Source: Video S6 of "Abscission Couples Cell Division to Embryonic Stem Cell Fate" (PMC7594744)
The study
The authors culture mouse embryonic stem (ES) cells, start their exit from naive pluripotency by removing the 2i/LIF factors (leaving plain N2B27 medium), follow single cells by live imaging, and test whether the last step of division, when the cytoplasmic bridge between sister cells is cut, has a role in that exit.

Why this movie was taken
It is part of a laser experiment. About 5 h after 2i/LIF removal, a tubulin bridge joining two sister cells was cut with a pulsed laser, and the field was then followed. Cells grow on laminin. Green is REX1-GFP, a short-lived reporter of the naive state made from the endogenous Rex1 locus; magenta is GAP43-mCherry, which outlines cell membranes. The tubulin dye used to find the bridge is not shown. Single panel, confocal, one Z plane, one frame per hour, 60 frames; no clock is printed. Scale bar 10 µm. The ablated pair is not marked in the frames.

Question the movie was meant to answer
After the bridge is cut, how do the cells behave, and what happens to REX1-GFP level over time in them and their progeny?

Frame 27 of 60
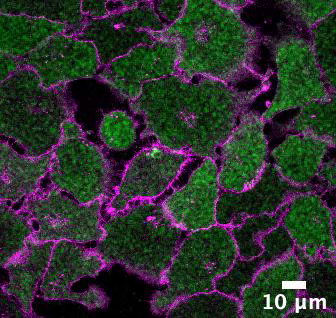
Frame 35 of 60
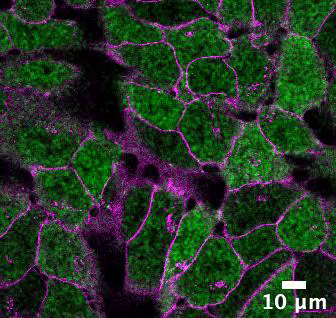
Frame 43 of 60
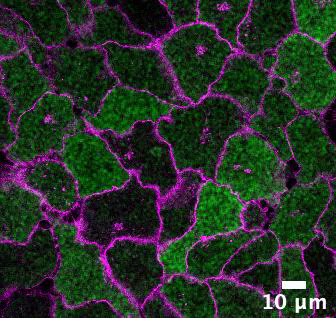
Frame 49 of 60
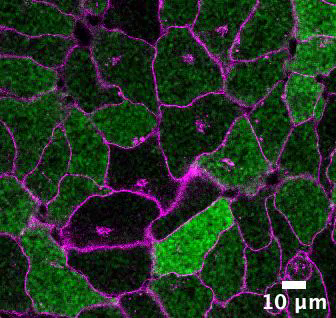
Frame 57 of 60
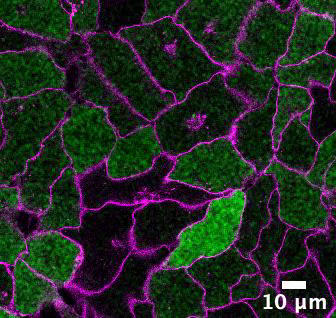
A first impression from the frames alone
A single cell brightens late after 2i/LIF removal and shows no division for about 33 h. Seen: the cell keeps its reporter while neighbours lose theirs, gains signal in absolute terms between about frames 43 and 53, ends at more than three times the typical level, and never visibly rounds up. Established: the reporter is short-lived, so a sustained high level needs continuing synthesis. Inference: this may be a refractory or reverting cell with active Rex1, possibly linked to slow cycling. Less excitingly, it may be compact and thick, or no longer cycling (polyploid or stressed). The gain is hard to explain by focus, since adjacent cells in the same plane go dark.

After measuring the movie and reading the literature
Stem cell stays bright; "33 hours" was eight
One stem cell keeps and modestly raises its green stem-cell marker while its sister dims, but the paper's own figure shows the video was sampled about every 15 minutes rather than every hour, so the cell was watched undivided for about eight and a half hours, less than a normal cell cycle, and need not be abnormal.

In a field of mouse embryonic stem cells losing naive identity, one wedge-shaped cell stays green. The first reader called it a late-brightening cell that does not divide for about 33 h, perhaps refractory or reverting.

First, what is missing. The tests that would decide its state (cycle reporter, naive factors, replating, volume marker) cannot be run here. This is one cell of one tracked sister pair. And it is not typical: at frames 53, 57 and 60 it is the only cell in the field above 100 units.

The brightening is real. I followed the cell through all frames from 26 to 60. Mean REX1-GFP goes from 99 to 132 display units in focus-matched frames, a 1.33-fold gain, mainly over frames 43-49. It ends near 3.7 times the segmented field median, partly because the field fades. Its sister, equal at birth, falls to 0.72 of its level. Display scaling or field-wide focus cannot do both; local thickness remains untested.

The time is very probably wrong. The legend says one picture per hour, but Figure 7F prints this field with a clock. By eye, 12 of 14 hourly panels match every fourth frame (2, 6, 10 ... 46), and the last two fit frames 50 and 54 less sharply. Figure 7G's points, starting near 6.25 h, agree. The cell was thus watched for 8.5 h, to about 21 h after 2i/LIF removal.

On that clock, lack of division is unremarkable. The dimming sister does not divide, and the 4 of 4 marked granddaughters of the ablated pair stay single from 13.5 to 19.5 h. A 16 h cycle was measured in another mouse ES culture.

Persistence is also expected. Unablated cells exit at about 20 h with a wide spread, and all are down only by 25-40 h. Temporary rises precede exit in Figures 1D and S1F. Kalkan and colleagues found, with the same reporter, that exit is asynchronous and that GFP-high cells at 20 h keep full clonogenicity. The cell is not from the ablated pair.

The best reading is a still-naive cell in mid-cycle that has not exited yet. Refractory, reverting or arrested behaviour is not supported, though the state itself is untested. What remains is one discordant sister pair. The paper reports only two such pairs, Figure S6B shows another after ablation, and Nakamura and colleagues saw unequal Nanog-GFP sisters. The practical outcome is the conflict between legend and figure clock, which affects any rate read from this movie.

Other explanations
1. Refractory, reverting or slow-cycling cell. For: a destabilised reporter that rises implies synthesis; it is the brightest cell at the end. Against: the 33 h premise is not supported; 8.5 h without division is shared by its sister and, for about 6 h, by 4 of 4 marked cells; the level never fell far below its birth value, so nothing shown reverted. The movie ends at about 21 h, too early to call it refractory. About 8%.
2. Optical or geometric (cell becomes taller or better placed in the plane). For: one plane, wandering focus, and the cell becomes compact at frames 44-46 as signal rises. Against: focus-matched rise remains 1.33x while the sister falls. Local thickness was not testable. About 12% as the main cause of the rise; it would not by itself account for the sister's fall.
3. Polyploid, stressed or dying. For: nothing seen. Against: born of a normal-looking division into two similar daughters, no blebbing. DNA content untested. About 3%.
4. Effect of the laser on this cell. Against: Fig. 7F marks the ablated pair and its daughters elsewhere. About 1%.
5. Display scaling or bleaching. Against: wedge, sister and median move in different directions in the same frames; no saturation. About 1%.

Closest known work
Nearest: PMC5399622, Kalkan 2017 (opened at passages). Same reporter; exit is asynchronous, intensity is heterogeneous at 25 h, population mean rises slightly in the first 16 h, GFP-high cells at 20 h remain fully clonogenic, most extinguish by 48 h. Differs: flow cytometry and replating, no tracked sister pair.
PMC7594744, source (opened): same field; asynchronous exit, temporary rises, rare discordant sisters; does not describe this cell.
PMC5833898, Nakamura 2018 (opened at passages): tracked mouse ES sisters; in differentiation medium Nanog-GFP differs between sisters as much as between non-sisters. Differs: reporter, medium.
PMC4320234 (opened at passages): 16 h cycle in Fucci2 ES cells on another substrate.
A Strawbridge 2020 study is cited by the source for sister correlation; not found in my searches and not read.
Left as new: one unablated pair in which a sister rises 1.33x as the other falls to 0.72x, n = 1.

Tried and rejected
Hidden division: every frame 26-60 viewed, none seen. Saturation, display scaling, field-wide focus: rejected as sole causes. Area x intensity as a volume proxy: not trusted, outline leaks at about frames 39-44. Frame correlation against lag: no comparable hourly monolayer to calibrate it, not used. Laser effect: marked lineage is other cells. Idea that the wedge is just one of many bright cells late on: not supported, it is the only one above 100 units at frames 53, 57 and 60. Not run: pixel registration of Fig. 7F to the movie, tracking of other unablated pairs.

